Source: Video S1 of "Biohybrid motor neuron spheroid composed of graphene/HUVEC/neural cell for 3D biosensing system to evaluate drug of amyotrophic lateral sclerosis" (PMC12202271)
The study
The authors build 3D neuromuscular junctions by placing human stem-cell-derived motor neuron spheroids, with or without graphene particles and endothelial cells, on engineered skeletal muscle bundles, and use bundle movement as a readout.

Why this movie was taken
It belongs to the basic description of the muscle bundle before spheroids are added. Mouse C2C12 muscle cells mixed with extracellular matrix proteins (Matrigel, fibronectin, thrombin) are set in a polymer (PDMS) mold and differentiated; the text links the video to Day 7 of differentiation. No stimulus is described. Imaging is by optical microscope, with no fluorescent marker mentioned. One panel with black borders; no clock, scale bar or label is visible in the first and last frames, and the frame interval is not stated. Some frames are repeats. The paper does not identify the individual regions seen.

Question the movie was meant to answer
Does the muscle bundle show any movement without stimulation, and if so, where and in what pattern?

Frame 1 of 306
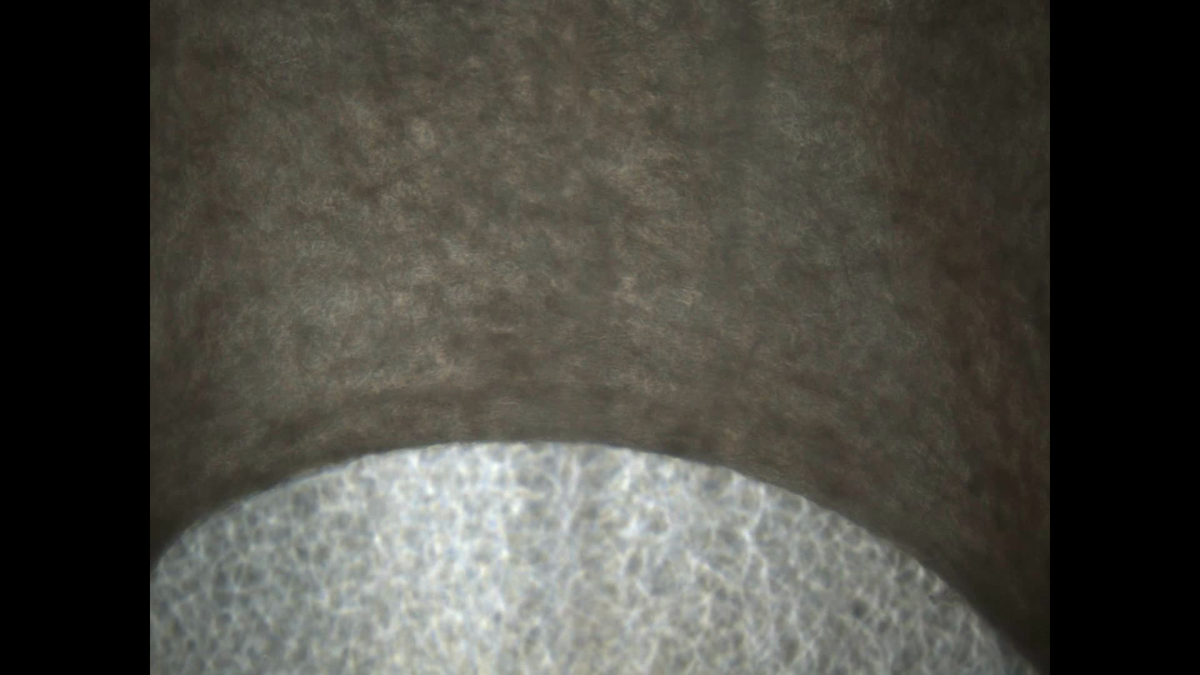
The tissue filling most of the field is probably the engineered muscle bundle: C2C12 myoblasts that have compacted a fibrin- and Matrigel-type matrix in the PDMS mold and, by about Day 7, should have begun fusing into multinucleated myotubes. It blocks much of the transmitted light, as expected of a thick, cell-packed tissue, and a fine fibrous grain runs through it. Near its smooth, arched free margin the grain turns parallel to the edge. This fits cells and matrix aligning along the line of tension, since cell traction between anchored regions typically pulls a free edge into such a curve. The bright, mesh-textured area beyond the margin is probably an opening with the substrate seen through it, though its identity is not given. No round spheroids are visible, which fits muscle alone.

In differentiated myotubes, membrane depolarization triggers calcium release from the sarcoplasmic reticulum, and actin and myosin in the sarcomeres then shorten the cell. C2C12 myotubes in ordinary culture seldom contract strongly by themselves (PMC4650824), but three-dimensional bundles of human muscle cells began twitching without nerves after a few days of differentiation (PMC4337710). The movie asks whether this bundle does so before motor neurons are added, and whether any twitching is local or shared across the tissue. The bundle is intact and appears to carry tension, but one frame cannot show whether it is contracting; individual myotubes and striations are not resolved.

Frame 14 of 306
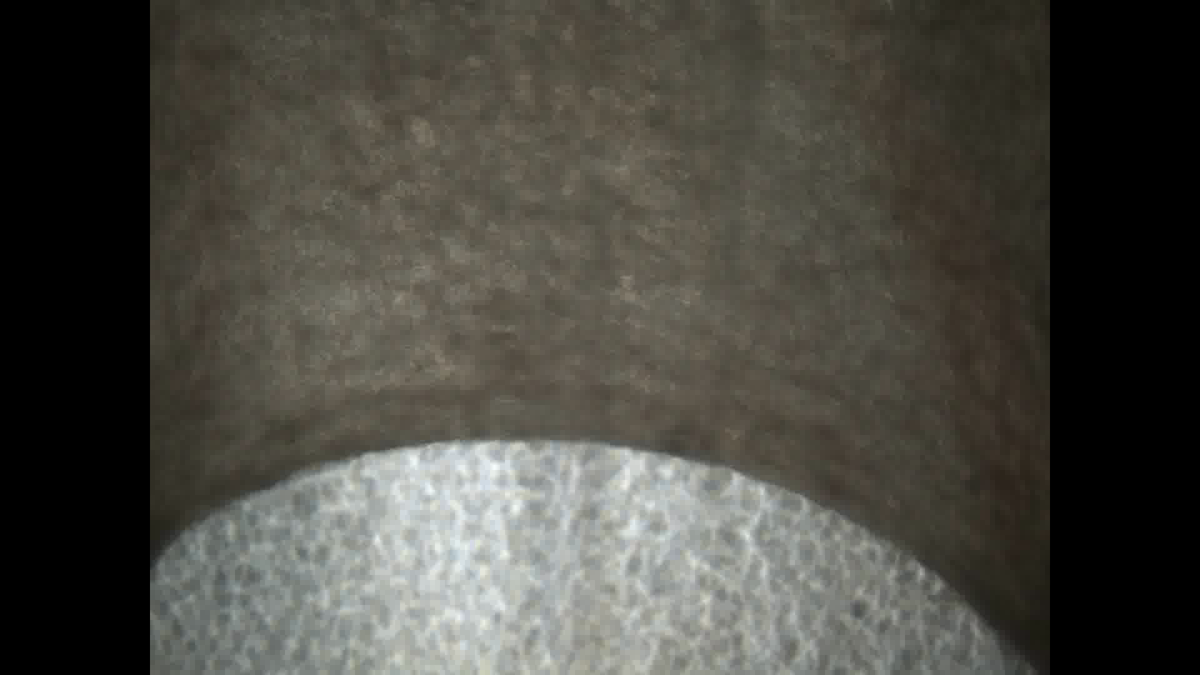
The bundle holds its shape and tension, with no clear twitch so far. Two movements are close to the detection limit. The crest sits very slightly deeper in the tissue from about frame 5 onward than it did at the start, while the mesh beyond it keeps its place. Tissue beside the shorter of the margin's two shoulders also draws a hair inward at frames 5 to 7 and is back by frame 8. If real, that brief shift would fit a weak pull by a few myotubes, with recoil once calcium is pumped back into the sarcoplasmic reticulum. The one-way change at the crest could be recoil from an earlier pull or slow tightening of the matrix by cell traction. Neither is large enough to call a contraction.

The grain inside the bundle looks smoother now, but this is image compression, not loss of fibres, and it could hide small local movements. Quiet myotubes, unsynchronized weak activity, or a pause between contractions all remain possible.

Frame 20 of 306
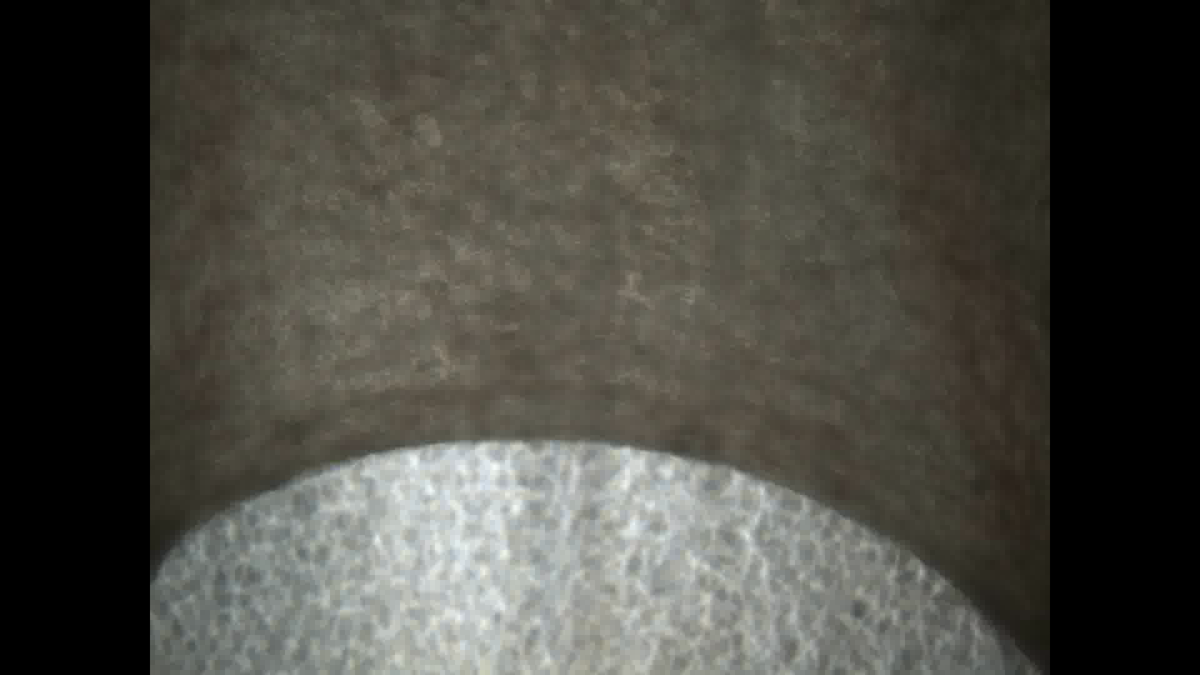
The bundle now makes its first convincing movement. By frame 20 all the visible tissue has slid sideways together toward the longer of the margin's two shoulders, by about 0.7% of the field's width. At the far end of the shorter shoulder the tissue slides over a little more of the opening, and along the longer shoulder the margin draws slightly away from it. The mesh beyond the margin stays still. Stage drift would have carried the mesh along too, so the tissue itself is moving.

Because landmarks on both sides of the crest travel nearly the same distance, the visible tissue is carried as a sheet, with little shortening between landmarks. The pull therefore probably comes from myotubes beyond the longer shoulder, outside the field, that contract together and pass force through the shared matrix. Release of an opposing tension at the other end could look the same. No recoil is seen yet, so a twitch is likely but not established; slow traction-driven remodelling would also leave tissue displaced.

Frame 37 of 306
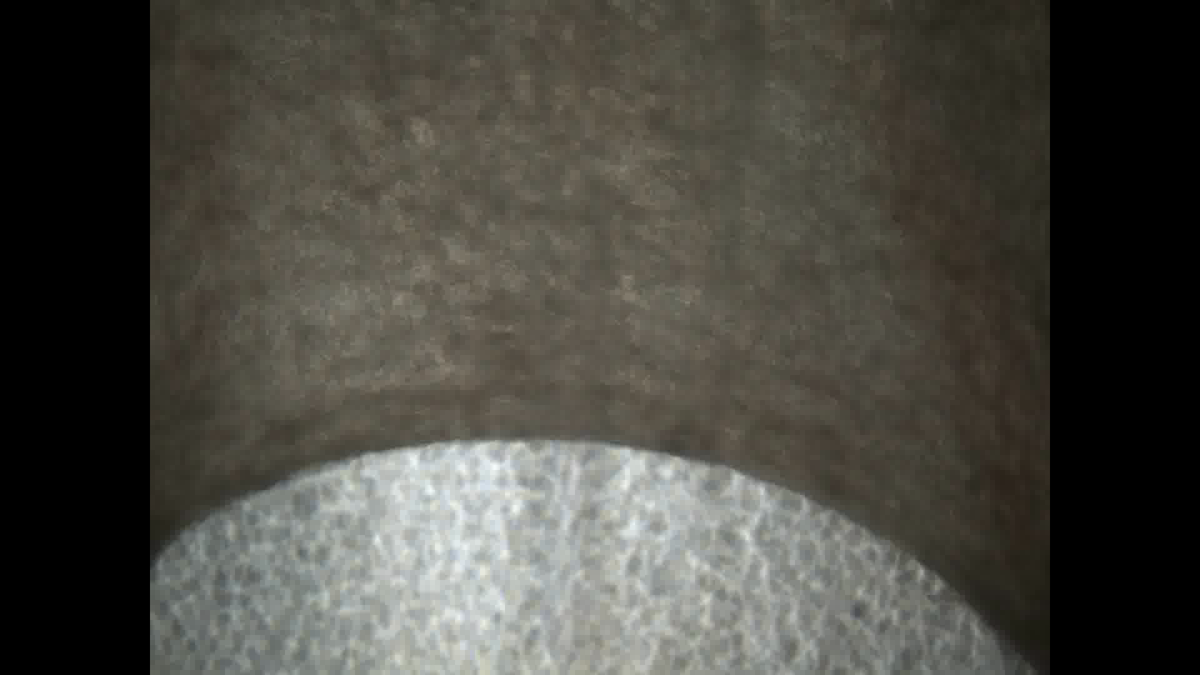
The bundle now recoils. The whole visible sheet of tissue slides back away from the longer shoulder and uncovers the far end of the opening beside the shorter one again, while the mesh beyond keeps its place. Most of the return is complete by frame 24 and the rest by about frame 27; the bundle then stays quiet.

This out-and-back sequence strengthens the case for a spontaneous twitch and makes slow traction-driven remodelling, which would leave tissue displaced, an unlikely cause. Probably calcium was pumped back into the sarcoplasmic reticulum, cross-bridges released, and the stretched matrix pulled the tissue back. Each image is held for about four frames, so the displaced tissue was caught in one image only, and neither the speed of the pull nor any holding of force can be judged. An opposing contraction outside the field could also drive the return. The tissue moves together, but it is mechanically coupled, so this does not show that all its myotubes fired. With no stimulus described, the trigger was probably intrinsic to the muscle.

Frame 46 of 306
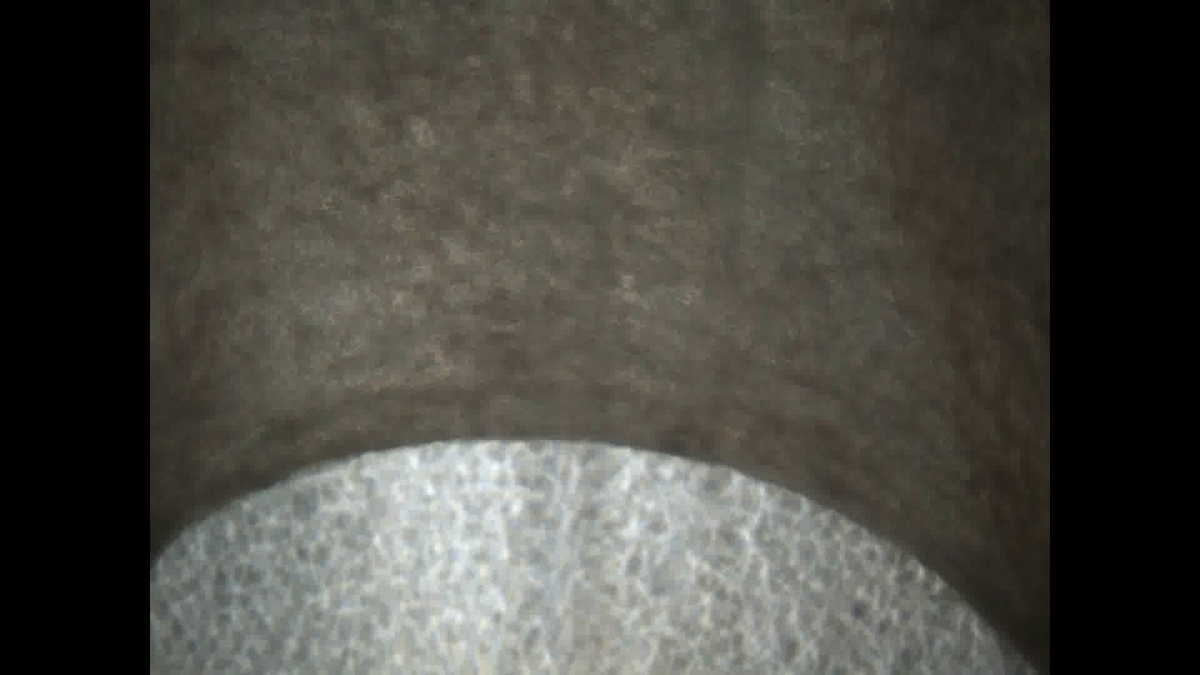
The bundle moves a second time, again without any described stimulus, and now across its margin rather than along it. By frame 43 the crest dips slightly into the opening, stays there through frame 45, and is back at its starting position one frame later. Tissue just inside the crest shifts weakly in the same direction, deeper landmarks barely move, and the mesh beyond keeps its place, so the tissue itself is moving.

A likely cause is a brief contraction of myotubes aligned with the curved edge: tightening an arc between its anchored ends flattens it, pushing the crest toward the opening. The quick return fits relaxation and elastic recoil, though a pull from outside the field could do the same. The different direction from the first movement suggests that another group of myotubes, or another balance of pulls, took part. The slight crest retraction before frame 14 may therefore have been recoil from an earlier contraction rather than a weak pull.

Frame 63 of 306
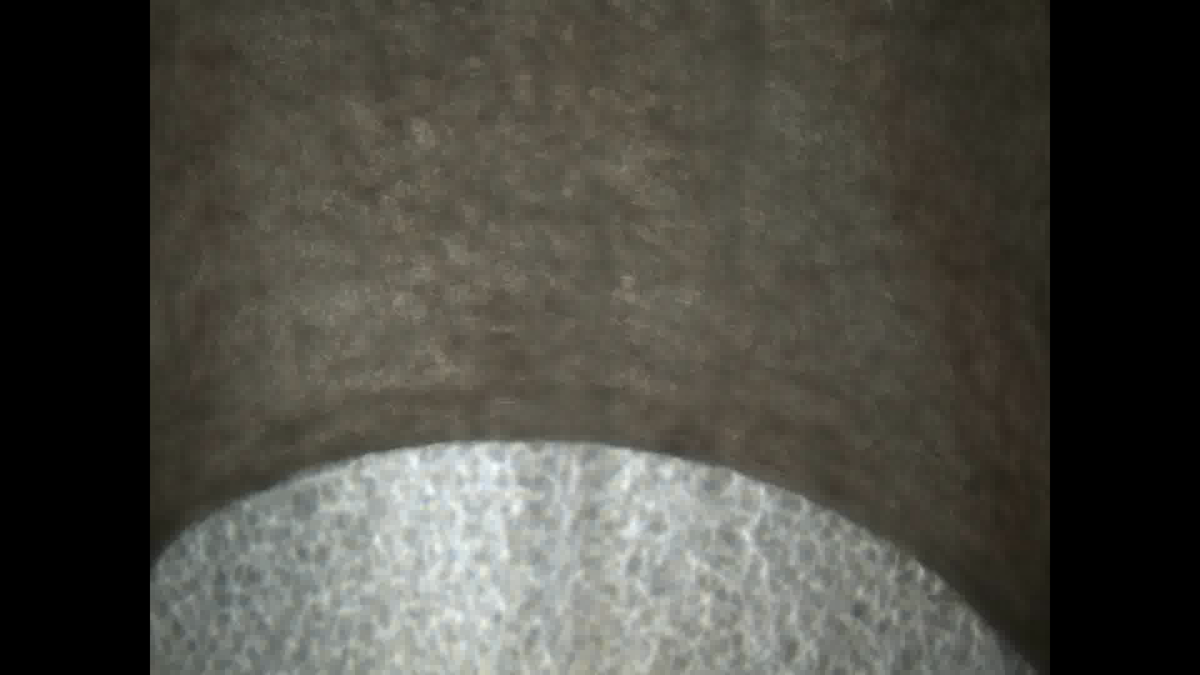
The bundle is quiet after its second movement. From frame 46 to frame 63 the crest, both shoulders and the landmarks in the central tissue keep their places. At most, the crest and the tissue just inside it sit very slightly closer to the opening from about frame 55, but this is too small to count as a contraction.

The margin stays close to the position it recoiled to, so the balance between tissue tension and anchorage was probably little changed by the earlier movements. This fits brief active shortening laid over a steady resting tension, held by stretched matrix and cell traction. The myotubes that pulled are probably relaxed, with calcium back in the sarcoplasmic reticulum, awaiting another spontaneous depolarization. Weak or opposing contractions that cancel in the coupled tissue could be missed. Movement so far is intermittent, but two events, repeated frames and an unknown frame interval do not allow a rhythm or rate to be given.

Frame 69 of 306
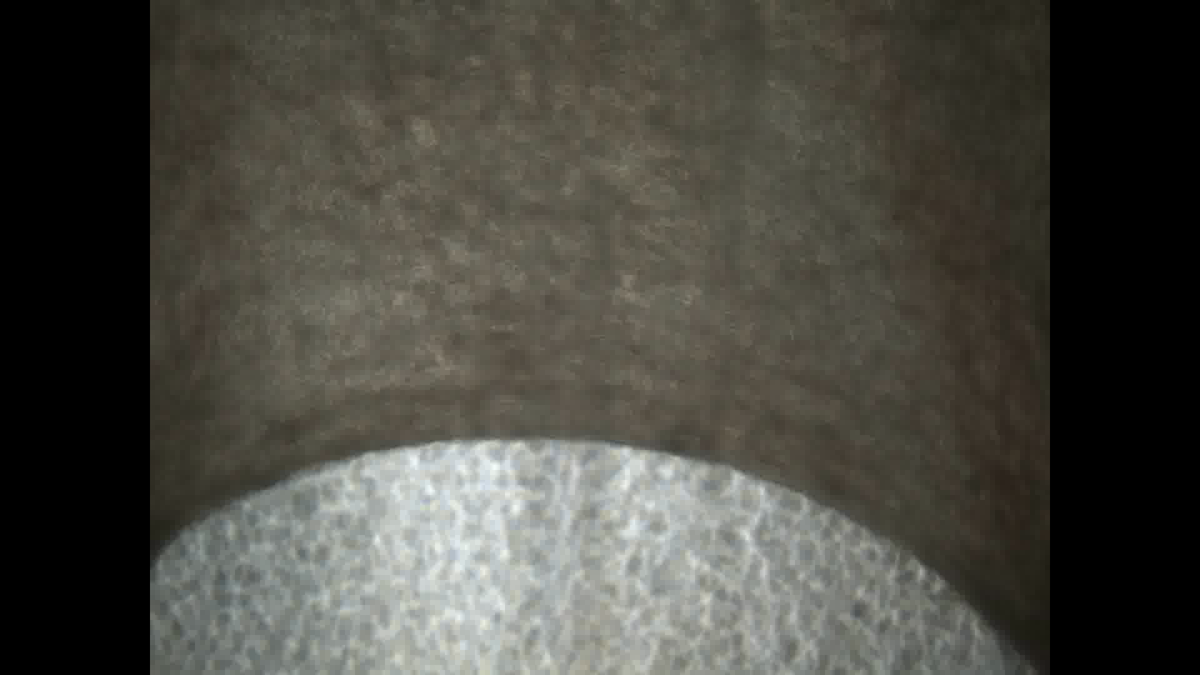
The bundle is pulled again without any described stimulus, toward the same side as at frame 20 but with a stronger inward component. By frame 65 all the visible tissue has moved toward the longer shoulder and deeper into the bundle, by about 1% of the field's width. The margin draws away from the opening at the crest and along that shoulder, while at the far end of the shorter shoulder the tissue slides sideways over it. The mesh holds still, so this is not stage drift. By frame 69 the tissue is almost back in place.

Shortening of the arc itself should bring the crest toward the opening, so this is not the local edge pull suspected at frame 43. The visible tissue is stretched slightly rather than shortened, and its inward travel is greatest near the longer shoulder. The contracting myotubes therefore probably lie beyond that shoulder and deeper, outside the field, with the matrix carrying the rest along. Release of an opposing pull could look similar. The quick return again fits relaxation and elastic recoil. The shared direction suggests that the muscle that pulled at frame 20 has fired again, while the smaller crest dip between them points to another source or another balance of pulls.

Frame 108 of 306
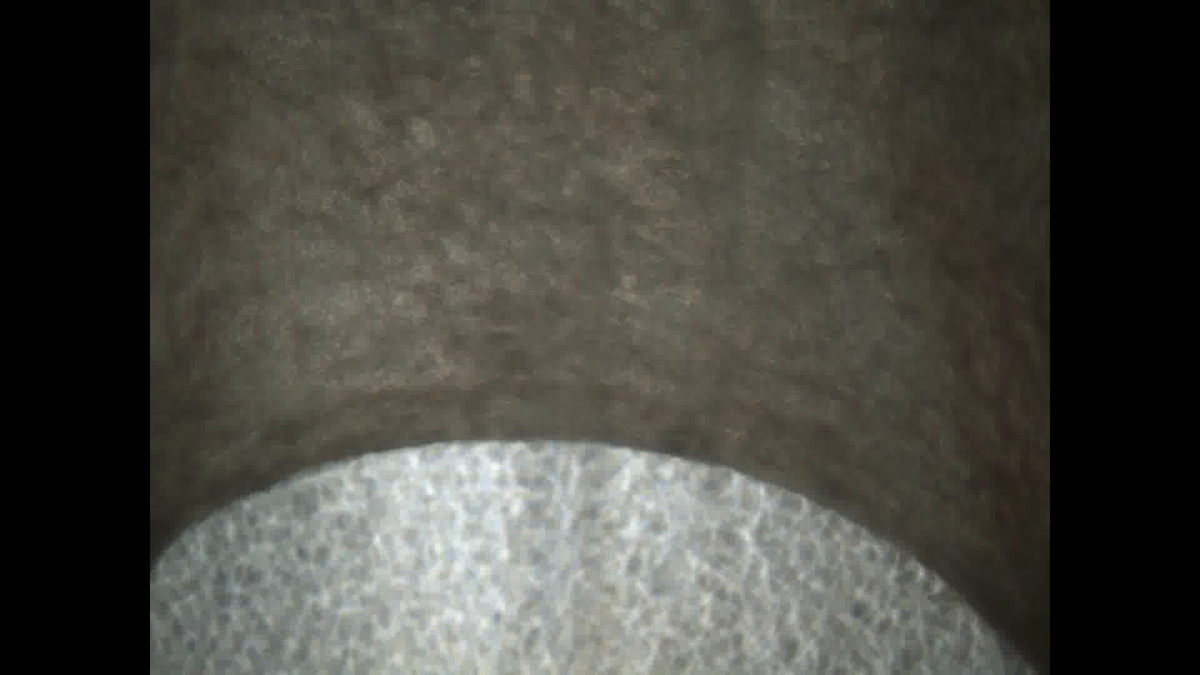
The bundle rests after frame 69, is pulled weakly once more, and rests again. At frame 98 all the visible tissue sits about 0.4% of the field's width toward the longer shoulder, while the crest hardly leaves its place because the shift runs along the margin there. By frame 101 most of this has reversed, and by frame 105 the landmarks are back; the mesh never moves.

The direction matches the movements at frames 20 and 65, so the same muscle has probably fired again, about 33 frames after the last time. The smaller shift may mean that fewer myotubes took part, but with a fresh image only about every four frames, and sometimes every eight, a full-sized twitch could have been caught on its rise or fall. The shift is almost purely sideways, as at frame 20, which may be an early stage of the pull before the inward part develops. Without motor neurons to drive it, each contraction probably depends on some myotubes depolarizing to threshold by themselves. The unchanged arch indicates that resting tension survived without obvious slippage or tearing.

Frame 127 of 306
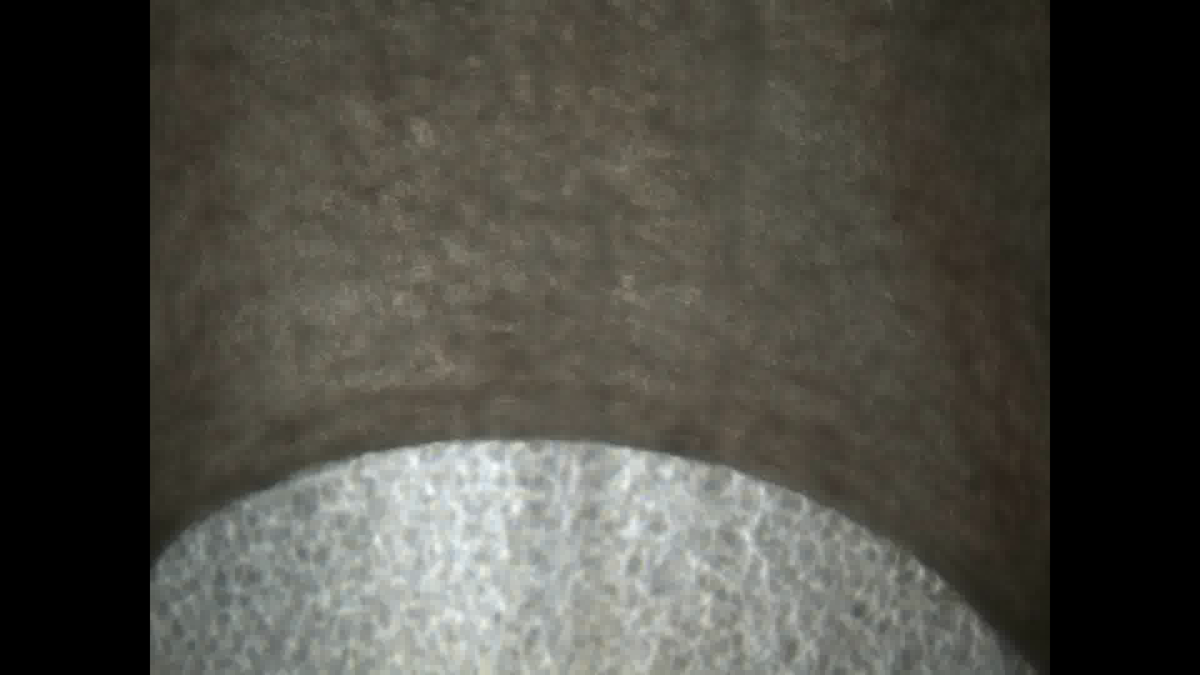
The bundle is at rest after the weak pull at frame 98. Both shoulders of the margin and the landmarks in the central tissue hold their places to within a hair. At most, tissue just inside the crest drifts slightly toward the shorter shoulder and the opening around frame 113 and is back by frame 120. That is at the limit of what can be separated from image compression, and could be a very weak pull near the edge.

Probably too few myotubes are depolarizing together to move the coupled tissue visibly, while stretched matrix and steady cell traction keep the arch in shape. Quiet does not mean that the myotubes have lost the ability to contract; the sideways pulls at frames 65 and 98 were also separated by rest. Local twitches may be absorbed by neighbouring tissue, and isolated calcium signals would not be visible without a reporter.

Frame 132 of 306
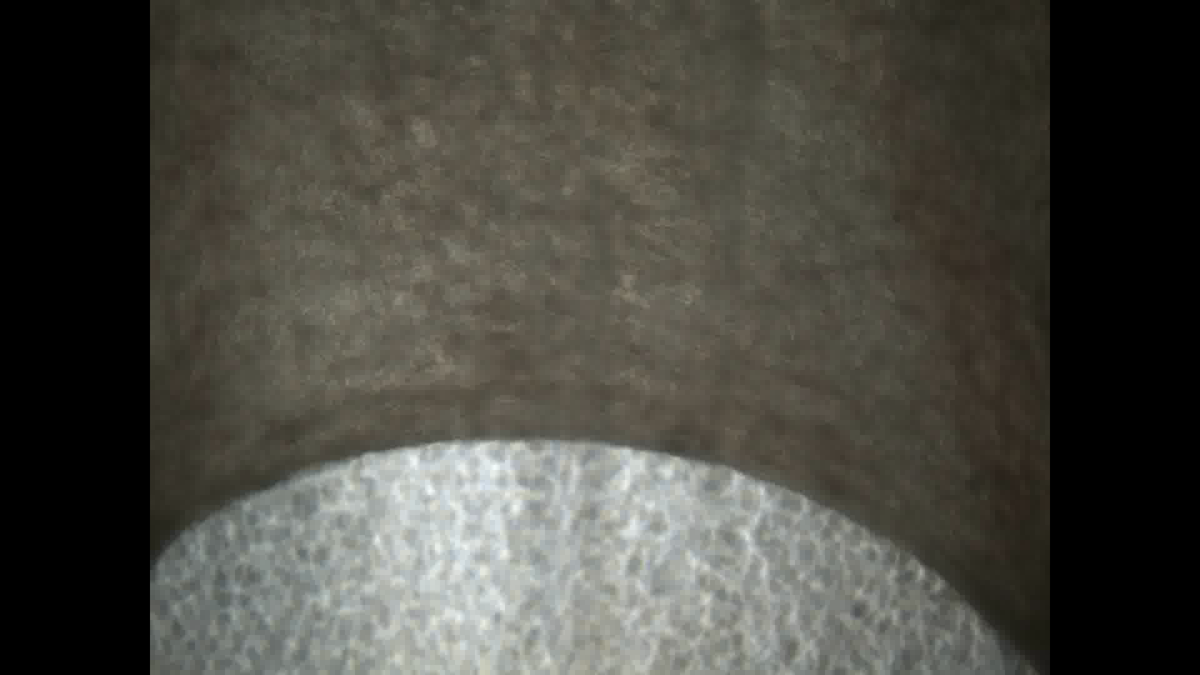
The bundle is pulled again toward the longer shoulder and inward, the largest such movement so far. By frame 128 all the visible tissue has moved by about 1.2% of the field's width. The crest and the longer shoulder draw away from the opening, and landmarks deeper in the bundle travel farther than those near the edge. One image later, at frame 132, the tissue is back in place, and the mesh stays put throughout.

The pattern closely resembles the movement at frame 65, so the same group of myotubes has probably fired again. The larger shift inside the tissue supports a pull from deeper in the bundle and beyond that shoulder, with the margin carried along through the matrix. Out and back within one sampled image fits a twitch, probably calcium release and reuptake followed by elastic recoil, although how long force was held cannot be told. The last three pulls, at frames 65, 98 and 128, are 33 and 30 frames apart. That begins to look like a repeating beat, as if the muscle that drives it depolarizes on its own cycle, but two intervals do not yet establish a rhythm.

